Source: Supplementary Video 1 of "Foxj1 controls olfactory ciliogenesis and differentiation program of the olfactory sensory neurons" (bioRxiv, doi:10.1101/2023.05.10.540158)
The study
The authors examine Foxj1 in olfactory sensory neurons (OSNs) of zebrafish and mice, using reporter lines, mutants, gene expression data and odour responses. OSNs carry several long cilia on a knob at the end of the dendrite, and these cilia hold the odorant receptors.

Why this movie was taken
It is a comparison with another species, recorded by S. Kleene. It shows a single OSN dissociated from the leopard frog Rana pipiens (cell suspension as in Kleene and Gesteland, 1991). There is one panel, in greyscale transmitted light, with no fluorescent marker and no mutation or drug treatment stated. No scale bar, clock or frame interval is given, so real time and size are unknown. The file has 990 frames, about half of them repeats. A bright, tapering object reaches the cell from the right in the last frame; the paper does not say what it is.

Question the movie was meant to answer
What, if anything, do the cilia of an isolated frog OSN do over time?

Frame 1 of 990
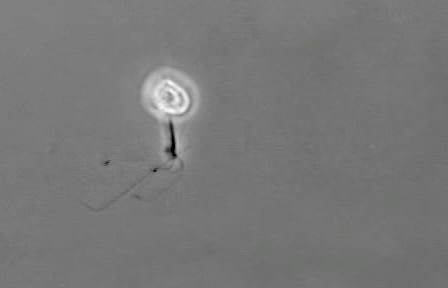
This olfactory sensory neuron has been taken out of the frog's nasal epithelium but keeps its sensory end. Its rounded soma is phase-bright with a sharp edge, which suggests an intact membrane, and a short, dense dendrite ends in a knob from which several very thin cilia spread. No axon is visible; it was probably torn off during dissociation.

In the animal, these cilia lie in the mucus. Their membrane holds odorant receptors, which act through a G protein and adenylyl cyclase to raise cAMP and open cation channels; calcium-activated chloride channels then boost the current. Long cilia add receptor membrane and reach further into the mucus. Classical electron microscopy found a 9+2 axoneme in the proximal part of frog olfactory cilia, thinning to fewer microtubules distally, so whether they can bend actively is a real question. With neighbouring cells gone, any rhythmic bending would have to come from this cell or from fluid flow.

At least two long cilia are resolved, both several times thinner than the dendrite: one runs straight and then turns sharply near its tip, the other curves around from the knob. Dark spots on or near them could be swellings or attached debris. A single frame cannot tell active bends from passive ones.

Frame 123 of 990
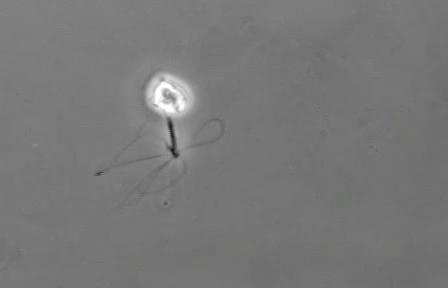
The neuron's cilia are bending repeatedly and rhythmically, which points to movement generated inside them rather than passive drift. At least five now fan out from the knob. The cilium beyond the knob reaches outward and curls back underneath three times, about once every 40 file frames. One beside the dendrite opens with it into a hooked loop twice and then falls out of step, while a cilium on the opposite side repeats more slowly, about every 60. Neighbours keeping different rhythms are hard to explain by a shared current, though local flow or jostling is not fully excluded.

The soma barely shifts, but the dendrite tilts from side to side and the knob moves with it, probably because ciliary forces pull on the cell's free end. The likely motor is dynein sliding microtubules in the 9+2 proximal shafts, with the thin distal parts trailing; neither is visible here. Mammalian olfactory cilia also have a 9+2 axoneme but lack dynein arms and are immotile (PMC4588048), so this frog cell differs. Work on frog olfactory epithelium described motile cilia, chiefly on less mature neurons, but this cell's maturity is unknown.

A dark spot on the opposite-side cilium forms part-way along the shaft, moves outward, vanishes and forms again in the next cycle. Attached debris would not come and go like this; a short stretch of bent shaft seen end-on, carried outward as the bend travels, fits better.

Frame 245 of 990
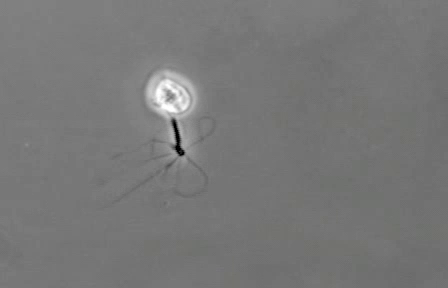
The neuron's cilia keep cycling through bent and extended shapes without weakening, so the cell is probably still supplying ATP to a motor in their shafts. The cilium beyond the knob extends outward and curls back underneath again and again, still about once every 40 file frames, a steady rhythm that drift would not produce. On the opposite side, one long cilium goes from a broad, nearly square loop to almost straight, its corner moving out along the shaft, while a neighbour kinks sharply close to the knob. Bends that form near the base and move outward fit force generation that starts in the 9+2 proximal region, though dynein remains an inference.

The cilium beyond the knob and the looping one beside the dendrite come back into step here: most of their openings and folds begin within a few file frames of each other, the partner usually folding slightly first. The knob swings away from them as they extend and back as they curl, so they may be coupled mechanically through the dendrite or the fluid.

A small particle below the knob stays put as cilia sweep nearby, weakening the bulk-flow explanation unless it is stuck to the glass.

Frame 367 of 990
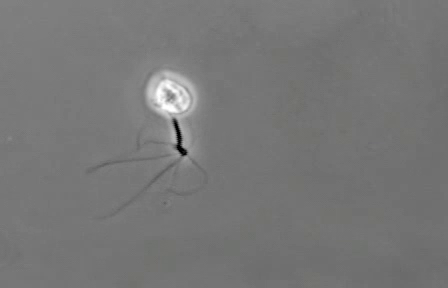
The neuron's cilia beat on at undiminished amplitude, but the timing between them drifts. The cilium beyond the knob reaches out and curls back underneath three times, about 40 file frames apart, while the looping one beside the dendrite is first out of step with it, folding well ahead, and later opens and folds after it. Their earlier close agreement is therefore not fixed: separate rhythms with weak mechanical coupling now fit better. The knob lies furthest toward these two cilia when both are folded in, and swings away when either extends, as expected if ciliary load tilts the compliant dendrite.

On the opposite side, a long cilium that is almost straight at first twice forms a hook in its outer part, which moves to the tip and straightens out. Its neighbour kinks well out along its shaft, and a dark, probably end-on, stretch of that shaft then moves outward and fades. Bending is therefore not confined to the base; bends appear to travel outward, probably from a dynein-driven proximal region, with the thin distal part following.

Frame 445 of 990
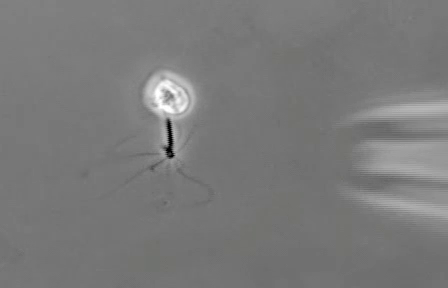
The neuron's cilia keep beating as the tapering object first enters, and their beating beforehand shows the object did not start it. The cilium beyond the knob and the looping one beside the dendrite fold together, then extend together as the knob swings away, supporting mechanical coupling. The knob had already swung before the object was visible, so I see no response to it yet.

The beat is probably three-dimensional. One cilium on the opposite side is long and straight, then twice forms a dark spot part-way along that moves outward and fades, as if a bend turning the shaft along the optical axis were travelling toward the tip. The two passages are about 50 file frames apart, slower than the roughly 40 of the cilium beyond the knob in the movie so far, so this cilium keeps its own rhythm. The faint shafts now could reflect fast or out-of-focus movement and do not show weakening.

The object's paired edges suggest a hollow glass pipette, perhaps for suction recording, though this is a guess. The particle below the knob has not moved, giving no sign of strong flow from it.

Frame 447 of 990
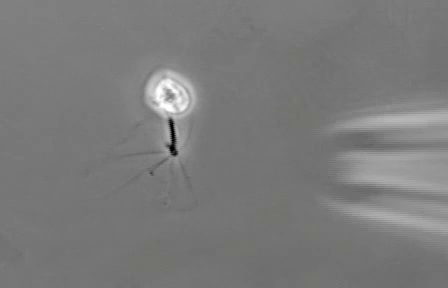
The neuron's cilia continue their stroke as the probable pipette moves closer, still out of focus and well clear of them. The cilium beyond the knob swings its base from reaching outward to pointing down past the knob, the start of a fold whose tip has not yet come underneath, while its partner beside the dendrite draws in. The knob shifts toward these two, about three times as far as the soma does, so this is mainly a tilt of the dendrite. It is the same relation seen before the object arrived, so I see no response to it.

So large a change over two file frames, probably about one new image given the repeats, means the base of the cilium swings quickly within a beat that repeats about every 40 file frames.

On the opposite side, a cilium that looked short is now traceable much further, supporting movement through the focal plane rather than weakening. The particle below the knob has not moved, so the approach brings no obvious current there.

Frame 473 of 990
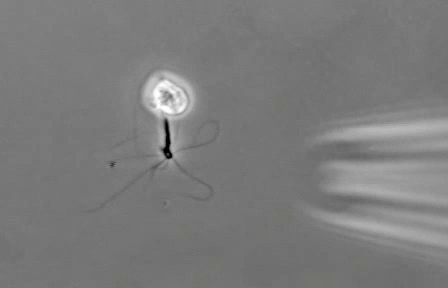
The neuron's cilia complete one fold and go through one extension, resolved step by step. The cilium beyond the knob first finishes curling underneath, stays folded briefly, then opens outward while its partner beside the dendrite unfurls into a wide loop. Extension takes about a dozen file frames, much like the fold before it, so there is no clear fast and slow half to the stroke. What separates the two halves is shape: the cilium folds with its base swinging in first, and extends base first with the tip still curved under. A base that leads both ways favours an internal motor near the knob over drift.

The knob first swings toward these two cilia while they fold, then back as they extend, while the soma moves only about a quarter as far, so the dendrite itself tilts under ciliary load. The probable pipette slows almost to a stop, yet the stroke goes on; the cilia keep their curves and the particle below the knob stays put, so there is no sign of suction or a response.

On the opposite side, one cilium hooks near its end and then straightens. Dark spots appear on different cilia at different times, which favours shafts seen end-on over one attached particle.

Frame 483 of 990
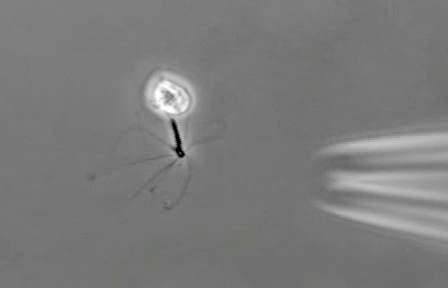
The neuron's cilium beyond the knob makes another fold, and the knob recoils the opposite way. It stays extended at first, then its base sweeps down and its tip comes underneath within about eight file frames, a little quicker than the preceding extension. As it sweeps, the dendrite tilts in the other direction with the soma almost still. This fits viscous drag on a driven cilium pushing back on its base, and explains why the knob reverses on extension.

The partner beside the dendrite stays looped, so the fold does not need both cilia. On the opposite side, one cilium reaches further out, carrying a dark spot that moves outward and fades, while a long neighbour looks shorter. As in earlier beats, this suits an end-on bend travelling to the tip and back into the focal plane better than a swelling.

The probable pipette sharpens without closing in, probably being lowered toward the cell's plane. The particle stays put, and I see no response.

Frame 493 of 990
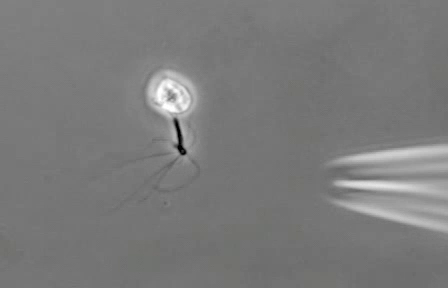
The neuron's two active cilia fold one after the other, then the first begins extending again. The partner beside the dendrite, still looped outward at first, draws in against the dendrite over the next several file frames. It therefore folds later than the cilium beyond the knob, and weak coupling with a lag fits better than strict synchrony.

The cilium beyond the knob then reopens: its proximal part pushes outward while its distal part still curves back underneath, making a widening loop. A base that leads and a tip that trails suggest force generated proximally, with the thin end dragged through fluid.

The knob shifts slightly toward these cilia and the soma, but the soma moves too, so recoil is unclear. On the opposite side, a broad arch becomes a short hook, either by bending or by leaving focus. The probable pipette sharpens without advancing, and the particle below the knob remains in place, so I see no response.

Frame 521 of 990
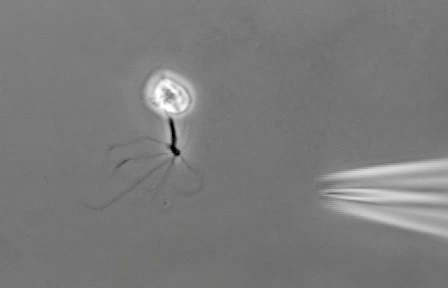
The neuron's two active cilia go through a full extension, and this time the partner is first to fold at its base. The cilium beyond the knob opens outward while its partner beside the dendrite unfurls, its tip curled into a small loop. The outer part of the first then curls gradually back underneath while its base still points outward. Meanwhile the partner collapses within a few images, before the base of the first has swung in. In the previous cycle the cilium beyond the knob led both phases; now it opens first but folds last. An order that changes from cycle to cycle favours separate oscillators, weakly coupled.

A fold therefore seems to have two parts, a slow curling of the outer shaft and a quicker swing of the base. As the pair extends, the knob again swings away, more than the soma does, and it shifts partly back as folding begins.

On the opposite side, the sharp bend in one cilium lies nearer the knob with time, either moving inward or foreshortened in depth, before darkening as if seen end-on. By itself this inward phase gives no support to a simple base-to-tip wave there. The probable pipette sharpens and edges closer, but the particle stays put, with no clear response.

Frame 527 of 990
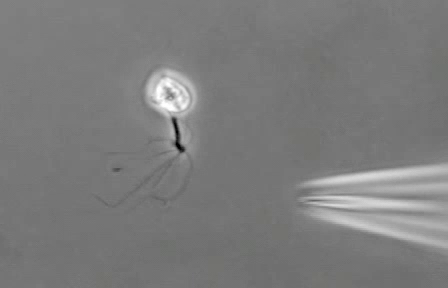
The neuron's cilium beyond the knob folds again, and the dendrite tilts the opposite way. The cilium starts as a wide outward loop and, within about six file frames, its distal part is drawn underneath as a narrower arc. Meanwhile the knob swings outward with the soma almost still, a second good example of recoil against a driven cilium. The partner now shows as a small, faint loop close beside the dendrite, so its earlier disappearance was probably folding.

On the opposite side, the lowest long cilium sharpens a gentle distal curve into a kink, while the uppermost arch shortens. A dark spot moves outward and becomes compact as the shaft leading to it fades, which fits either a tip turning in depth or a swelling.

The folding cilium appears to cross the particle without moving it. Unless the two lie at different depths, the particle is probably stuck to the glass, so I relied on it too much as a flow marker. The probable pipette advances, but the knob's swing toward it matches earlier recoil and need not be suction.

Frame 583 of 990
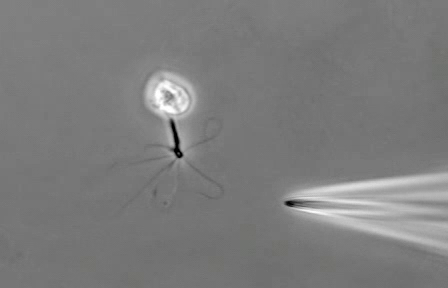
The neuron's two active cilia complete a cycle and open again, but their order of opening is not fixed. The partner beside the dendrite extends first, tip curled into a loop, while the cilium beyond the knob is still folded; that one then reaches out, folds back first, and the partner follows. Opening first and closing last, the partner stays out longer, which fits weakly coupled oscillators with different waveforms.

The knob again sits toward the pair when both are folded and away when both extend, with the soma almost still, as ciliary load on a flexible dendrite predicts.

On the opposite side, the compact dark spot vanishes, then reappears and moves outward during the next fold before disappearing again. A permanent swelling is therefore less likely than a shaft repeatedly turning in depth, perhaps on a similar period.

The probable pipette's tip comes into focus, edges closer, then nearly stops. Beating continues through this without a clear response.

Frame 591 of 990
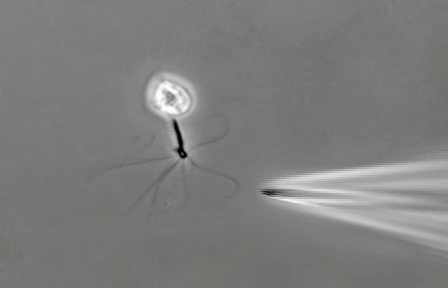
The neuron's two active cilia open further as the probable pipette advances again, and the dendrite begins to tilt toward them and toward the tip. The cilium beyond the knob pushes its bend outward, leaving only a short hook at its tip, while the partner's closed loop relaxes into an open arch. The knob moves toward this pair with the soma almost still, but only by about a third of its usual swing. In earlier beats, too, it could turn back while the pair was still extended, just before folding. This may therefore be the ordinary reversal, the summed load of all the cilia, or the first pull of the pipette; the interval alone cannot separate them.

The opposite cilia are also active: the uppermost short arch swings toward the soma and breaks into separate in-focus pieces, and its long neighbour straightens away from the pipette. Cilia lengthening in opposite directions argue against strong bulk flow. The compact dark spot lengthens into a continuous shaft, which further supports a cilium turning in depth. The pipette remains clear of the cilia, and beating continues.

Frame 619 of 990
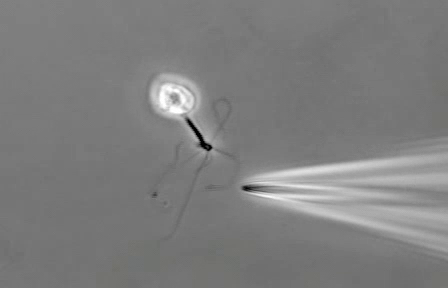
The neuron is now leaning toward the probable pipette as the tip closes in, most likely pulled by flow into its mouth. The dendrite tilts steadily, with a bend just above the knob midway, until the knob is displaced about twice as far as in any earlier ciliary swing, and it does not swing back when the cilia reopen. The soma moves only slightly. The summed load of the cilia had never done this, and the lean starts as the tip advances, so inflow is the better explanation, although its flow cannot be seen.

The two active cilia fold and reopen once more during the lean, and the partner beside the dendrite leads both phases. It draws in to a faint loop against the dendrite while the cilium beyond the knob is still curling underneath in a slow, narrowing arc. It then re-extends with a closed loop at its tip, and the other cilium pushes outward last. My note that the partner closes last therefore does not hold for every cycle, as expected of loosely coupled oscillators.

At the end a dark ciliary tip below the knob blurs into a streak level with the pipette mouth and pointing at it, as if it were being drawn there. On the opposite side, one long cilium curls inward and ends with a dark spot near its end, while another straightens and reaches further out.

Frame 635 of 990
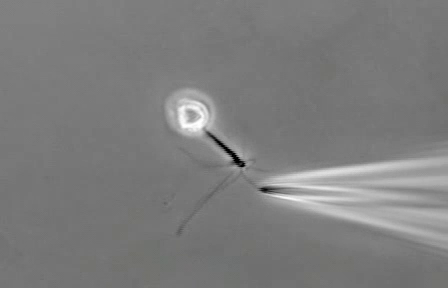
The pipette now holds the neuron by a cilium. A dark ciliary tip is drawn to the mouth, and within about one new image (621 to 623) the whole cell jumps toward it, soma included, leaving a straight, apparently taut shaft between knob and tip. Suction probably drew the cilium in, though adhesion could also hold it. The held shaft springs from the underside of the knob, where a shorter neighbour arises, and a shaft still points out from beyond the knob. The captured cilium is therefore probably that shorter neighbour rather than the one beyond the knob.

The pipette then withdraws slowly and the knob follows, with the soma lagging. The cilium therefore transmits force to the dendrite, which swings toward the pull, straightens and looks about a fifth longer, through stretch or by turning into the focal plane.

The free cilia remain mobile: the partner's loop collapses during the jump, then its shortened shaft curls near the knob, and two long opposite cilia converge. The jump itself may be passive drag, but later shape changes suggest beating continues. One dark tip travels with its cilium, reviving the swelling explanation. The particle's immobility supports its being stuck.

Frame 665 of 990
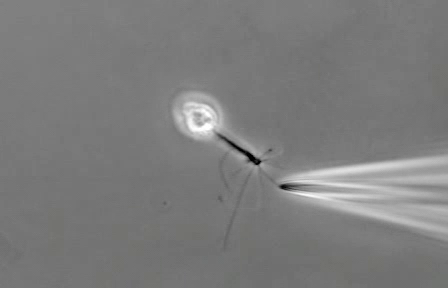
The neuron is still tethered by the shaft running into the pipette and is being drawn slowly toward it, while its free cilia keep bending. The shaft first lengthens as the pipette withdraws. Once the pipette nearly stops, the knob keeps advancing and the shaft shortens, with the soma following by a smaller distance. Continued suction pulling more cilium into the opening probably explains this, although recoil or a change in depth could contribute.

Because the pipette is nearly still, towing alone cannot easily explain the free cilia. Beside the dendrite, one extends straight, then contracts into a small loop near the knob. Another arches outward beyond the knob, then folds or leaves focus. This resembles the earlier pair, which supports a different, shorter cilium being the one held. On the opposite side, a broad, outstretched cilium curls down beside the dendrite.

The dark tip there fades as its shaft lengthens, and dark spots appear on other cilia, again favouring shafts turning in depth over a swelling.

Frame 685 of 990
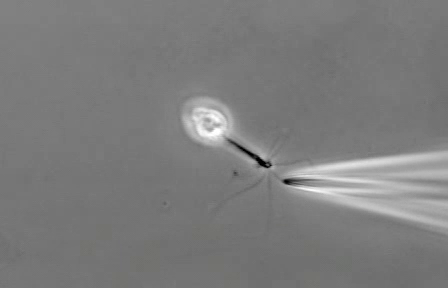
The pipette reels the neuron in by its held cilium while the free cilia go on cycling. The tether keeps nearly the same length at first, then shortens quickly late in the interval with the pipette barely moving, as expected if suction draws more shaft into the opening. The soma now follows about as far as the knob and the dendrite does not visibly lengthen, so the pull reaches the whole cell, which is only weakly anchored.

Before that pull, with the cell almost still, the small loop beside the dendrite opens into a long shaft and the cilium beyond the knob reaches outward with a hooked tip. Towing cannot easily explain this, so an internal motor is probably still working. That second cilium arches close to the pipette without entering, so suction is probably very local.

On the opposite side, one cilium shortens to a stub, then to an isolated dark spot, consistent with turning in depth. Its long neighbour swings toward the soma mainly during the pull, so drag may contribute.

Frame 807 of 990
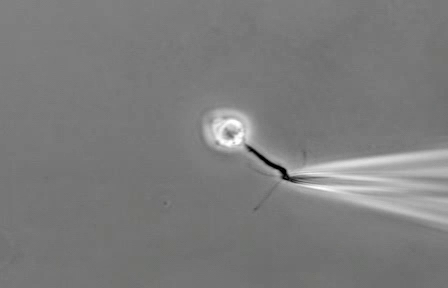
The neuron is now docked by its knob against the pipette mouth, and its free cilia still bend, the clearest evidence so far that they move themselves. Suction draws in the remaining tether by about frame 711, then the knob stops at the opening, probably because it is too wide to follow its cilium inside. In recordings from this species, one cilium of an isolated neuron is drawn into a patch pipette until a seal forms where the knob meets the base of the cilium (PMC3012700), and the scene matches this; no seal can be seen here. The dendrite now kinks just behind the knob, so the clamped end is probably turned toward the opening.

With knob, soma and pipette almost still, towing cannot explain what follows. The cilium running back toward the soma goes from a hook to a narrow loop, shrinks close to the knob, then extends again. Its neighbour shortens almost to the knob and returns as a hooked, then straight shaft, about every 28 file frames. Those on the pipette side arch, then leave only a short visible segment, by folding or leaving focus. Beating therefore does not need the knob to swing, which supports my view that the earlier swings were mainly a consequence of ciliary force.

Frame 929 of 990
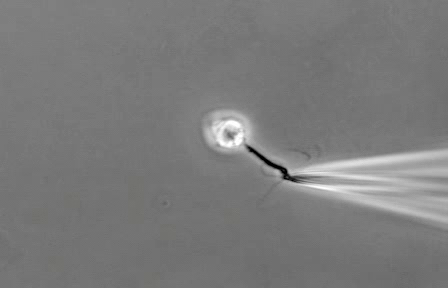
The docked neuron goes on beating its free cilia with the knob, soma and pipette all but still, so the bends need neither towing nor a swinging base. The cilium running toward the soma is a short arc, then a long shaft with a hooked tip, then a narrow loop by the dendrite, and repeats much the same sequence about every 40 file frames. Its neighbour alternates between a straight shaft and a dark stub at the knob, probably by turning in depth, but does so about every 30. These recurring shapes show regular internal oscillators, probably dynein-driven.

Two cilia on one clamped knob that keep different periods slide past each other in phase: the neighbour is sometimes a stub while the first is long, but once both are short. They therefore run as separate oscillators, and any coupling is weak with the knob held. On the pipette side, a cilium twice unfurls into a long loop away from the opening and shortens again, so suction reaches little beyond the mouth.

The soma stays phase-bright and no stroke visibly weakens, so ATP supply probably holds. Whether the trapped cilium beats cannot be seen.

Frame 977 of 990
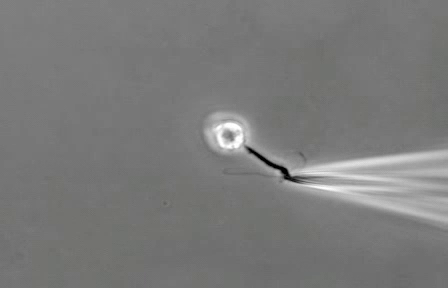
The docked neuron drives another full stroke of its free cilia, and the pipette-side one shows a bend travelling from base to tip. Its hook starts close to the knob, opens into a wide loop, moves to the far end step by step over about 16 file frames and disappears as the shaft becomes almost straight. After a short pause the cilium folds within about 10 and is reduced to a short dark hook. This progressive unrolling with the base clamped fits dynein sliding microtubules in turn along the shaft, and matches the outward-moving bends seen on the free cell. Movement in depth, or a second pipette-side cilium overlapping the first near the knob, could still distort the picture.

The cilium toward the soma lengthens with a hooked tip, which then tightens into a hairpin, while its neighbour shrinks from a long shaft to a stub. They are nearly opposite in phase here, but neither was clearly extended early on, so coupling still looks loose. The soma's changed texture probably reflects focus, since the particle changes too, rather than injury.

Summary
A frog olfactory neuron holds its odorant receptors in the membrane of long cilia rooted on the dendritic knob. In this isolated cell those cilia beat rhythmically, probably by dynein sliding microtubules in the 9+2 proximal shafts, although no motor or axoneme is visible. Before any object is near (frames 1 to 436), the cilium beyond the knob extends and curls about every 40 file frames, and others keep similar or slower rhythms. The knob tilts with them, probably under ciliary load (clearest at 483 and 527). From 437 a probable glass pipette approaches and beating continues. From about 591 to 619 the dendrite leans toward the tip, twice as far as any earlier swing, probably pulled by inflow. Between 621 and 623 the cell jumps, tethered by a captured cilium, and it is then reeled in. By about 711 the knob is docked at the mouth, as in single-cilium recordings from this species (PMC3012700), and the free cilia keep beating to 977 with the cell almost still. The soma stays phase-bright and no stroke visibly weakens, so energy supply probably holds. Real time is unknown; if each new image, about two file frames, is a video frame at roughly 30 per second, the beat would be about 1.5 per second, but this is a guess.

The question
The cilia of this neuron move actively: they bend and re-extend in a regular rhythm, with varying order between cilia. The movie answers this clearly for repeated movement and strongly for an internal origin. Frames 1–436 show some ten cycles before the pipette is in view, with neighbours keeping different periods. Frames 725–977 are strongest, because cilia still cycle while knob, soma and pipette barely move. The particle is weak evidence against flow, since it is probably stuck to the glass. Mammalian olfactory cilia lack dynein arms and are immotile (PMC4588048), so the contrast is real, but the motor, frequency in real time and three-dimensional waveform remain unanswered without a clock, marker or motor inhibitor. One cell cannot show how common motility is, or at which maturity.

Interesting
First, the free dendrite tilts with the beat, the knob lying toward the two best-followed cilia when they are folded and away when they extend. Ciliary forces may load a flexible dendrite and couple neighbouring cilia; whether the cell senses this load is a guess. I am moderately sure of the load effect before frame 591, after which the pipette probably pulls. Tracking every cilium in three dimensions, with the knob free and then clamped, would test it.

Second, the cilia are separate, loosely coupled oscillators. The two best-followed ones exchange the lead and slip in phase, an opposite-side cilium cycles about every 50 file frames against 40, and on the docked knob two neighbours cycle about every 29 and 40. I am fairly sure of this. High-speed imaging with phase analysis, in media of different viscosity, would test whether the dendrite or the fluid couples them.

Third, bends appear to travel from base to tip, both on the free cell, where a dark, probably end-on stretch of shaft moves outward in most cycles of one cilium, and on the docked one (929–947), though the distal shaft is thought to have fewer microtubules. The proximal motor may drive a passive tip, or dynein may extend further. I have moderate confidence in the wave, because depth could distort it, and low confidence in which cause. High-speed volumetric imaging, dynein staining and electron microscopy of the same cilia would help.

